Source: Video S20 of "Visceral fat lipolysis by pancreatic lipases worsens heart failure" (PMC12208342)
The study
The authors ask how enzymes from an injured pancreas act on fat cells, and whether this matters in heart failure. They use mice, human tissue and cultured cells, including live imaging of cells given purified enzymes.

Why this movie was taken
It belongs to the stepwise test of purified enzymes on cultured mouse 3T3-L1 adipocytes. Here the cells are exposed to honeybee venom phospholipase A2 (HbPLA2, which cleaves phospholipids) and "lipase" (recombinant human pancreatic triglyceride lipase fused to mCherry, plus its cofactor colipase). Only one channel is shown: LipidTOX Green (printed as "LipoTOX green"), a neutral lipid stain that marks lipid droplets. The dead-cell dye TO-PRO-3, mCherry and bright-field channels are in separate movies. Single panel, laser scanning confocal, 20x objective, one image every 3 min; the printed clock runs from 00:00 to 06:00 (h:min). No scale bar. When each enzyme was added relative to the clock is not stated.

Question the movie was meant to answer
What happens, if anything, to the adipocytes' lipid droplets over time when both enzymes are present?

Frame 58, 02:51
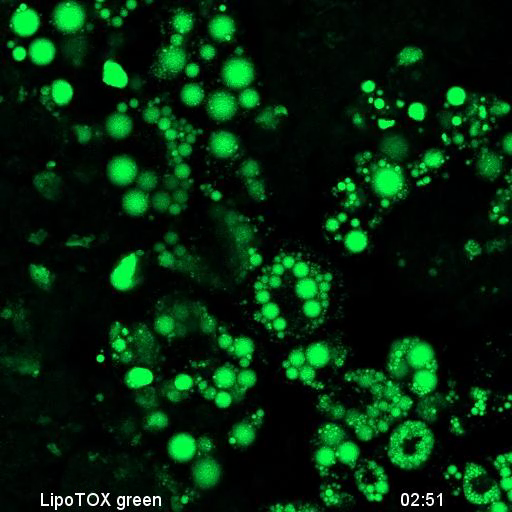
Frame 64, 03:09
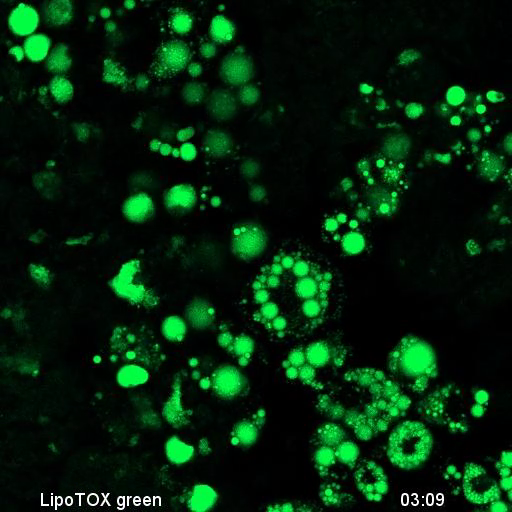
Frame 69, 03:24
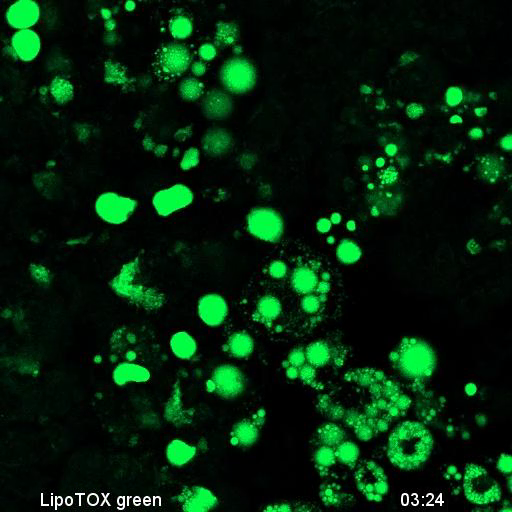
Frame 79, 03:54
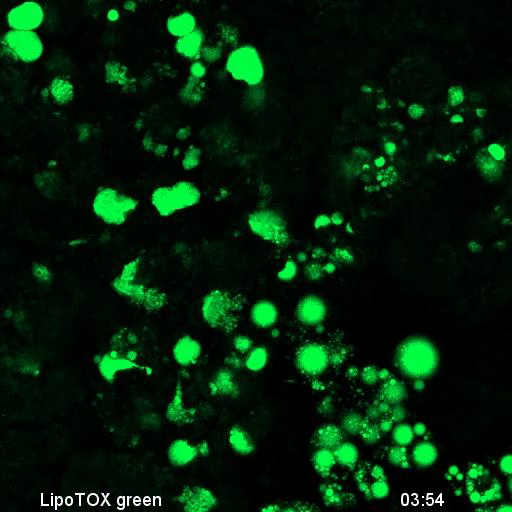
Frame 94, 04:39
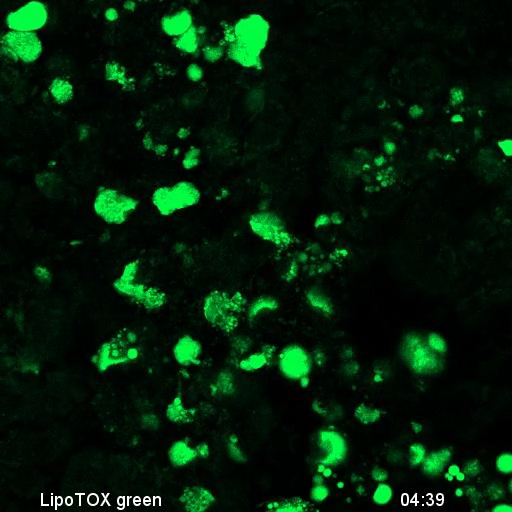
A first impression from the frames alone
Pooled fat freezes into fixed, angular shapes, as if fluid oil had become a solid or gel. Frames: the teardrop of 02:51 is bent by 03:03 and a granular V by 03:09, and keeps that V until 06:00. The two bodies from the largest ring and the frayed body also keep concave or angular outlines for about two hours. Established: fluid oil under interfacial tension rounds up quickly. Inference: the surface or interior has become solid-like, perhaps through fatty acids, soaps with calcium or a liquid-crystalline product phase. This may be a cell-culture counterpart of the saponified deposits of fat necrosis. The late central drop that rounded up again by 05:36 shows that not every deformed drop is set.

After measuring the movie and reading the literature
Enzyme-eaten fat drops leave lasting angular residues
After pancreatic lipase breaks into fat cells, most large pooled fat drops lose their roundness and end as notched, grainy lumps that stay unround for an hour or more, as if no longer ordinary liquid oil, although what they are made of was not tested.

What was not tested comes first. Nothing here measures stiffness or chemistry, the inactive-lipase figure (S17) was read only as a caption, and the orlistat control is weak. The shape change is seen; 'solid or gel' is inferred.

Liquid fat in water should round up. Early in the movie it does: droplets in invaded cells merge into large, smooth, round drops. Later it does not. Of 7 large single bodies present at the end, 7 trace back to a rounder drop and were already unround an hour earlier, two of them only mildly. The V is clearest: solidity falls from 0.94 at 02:54 to 0.62 by 03:57 and is 0.70 at 06:00. One smaller body stayed round for three hours, so the change is common, not universal, and 10 of 24 traced bodies went uncounted. Drift and saturation do not explain it. The shapes creep and shrink, so 'frozen' is too strong.

Bright field of the same field shows the three named bodies turning from smooth to wrinkled to granular as they notch. By eye this happens behind the advancing lipase. At the end 8 of 8 large bodies read redder than their surroundings, but on a near-saturated display, and the late central drop read dimmer as it began to deform.

One independent movie, with pancreatic extract, repeats it in the one drop tracked: it dents, takes on the TO-PRO-3 display colour, and stays a dumbbell for about 2.6 h, though it grows and reshapes for the first hour. Colour does not track shape there: half of round and half of unround bodies are magenta at the end. With phospholipase alone drops stay smooth and round and can still merge. Under orlistat I saw no lumps, but the shape measure drifted there.

The best reading is a non-rounding lipolysis product, about 60%; calcium soap specifically about 20%. Restraint by debris remains possible. The first reader's exception also needs care: the late central drop rounds in green, but in bright field its rim was round throughout while the clear oil inside became a crescent. In some bodies green marks only the remaining stainable oil.

The paper pictures the 6 h residues but in passages read calls them droplet loss and dye uptake; it reports calcium-positive amorphous necrosis in tissue. Ordered phases inside digesting oil drops are known from food emulsions. What is left is a live sighting in fat cells, and a caution, not quantified, that some TO-PRO-3 objects may be lipid.

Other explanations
(a) Fluid oil held in shape by debris: about 20%. FOR: residues lie in dense debris and the V's notch faces debris. AGAINST: bright-field texture of the body changes (3 of 3 named bodies), and oil in PLA2-killed cells stays round, though that debris is sparser. No test separates them.
(b) Stain geometry: green marks only the remaining stainable oil inside a larger body. About 35% as a contributor, overlapping with the main reading. FOR: late central drop, round rim with crescent of clear oil. AGAINST as the whole story: for the V at f59-63 and the right-hand ring body the bright-field outline follows the notch. A persistent concave oil boundary still needs a non-fluid neighbour.
(c) Solid crust on liquid oil, against solid throughout: not separable here.
(d) Focus, tilt, drift or saturation: under 5%.
(e) Crystallisation from cooling alone: under 5%. The two controls stay round, but they are different dishes and imaging temperature was not checked.

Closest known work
Nearest opened, other than the source: PMC6906996 (opened in part). Same: lipolysis turns the interior of oil drops into ordered liquid-crystalline phases. Differs: food emulsions, X-ray scattering, no adipocytes, no drop shapes. Left as new: only the live sight of the shape change in fat cells.
PMC12208342 (opened; source): pictures the residues and reports calcium-positive amorphous tissue necrosis, without describing the transition.
Patton and Carey 1979, 'Watching fat digestion' (not opened; cited in PMC6906996): from memory, light microscopy of oil drops forming a crystalline soap phase and a viscous phase. A lead only, and it may remove most of the novelty.
Openings only: PMC7137450 (liquid-crystalline droplets in fatty liver), PMC4878183 (macrophage digestion of dead adipocytes), PMC13091641 (clinical fat saponification).

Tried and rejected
Field-wide solidity as proof: rejected, same low values from touching droplets in intact cells. Control solidity: mmc17 flat (fraction below 0.85: 0.07, 0.14, 0.10, 0.04, 0.02, 0.02), but mmc24 orlistat rises 0.03 to 0.22, which goes against a clean control; I saw only clusters and no angular lumps in 6 frames, so orlistat is weak evidence. Dye colour against roundness in mmc14: no separation. First crop of the late central drop was misplaced, redone. No viscosity estimate: no scale bar or interfacial tension. Searches for solid, non-spherical adipocyte droplets and soap microscopy found no direct match.

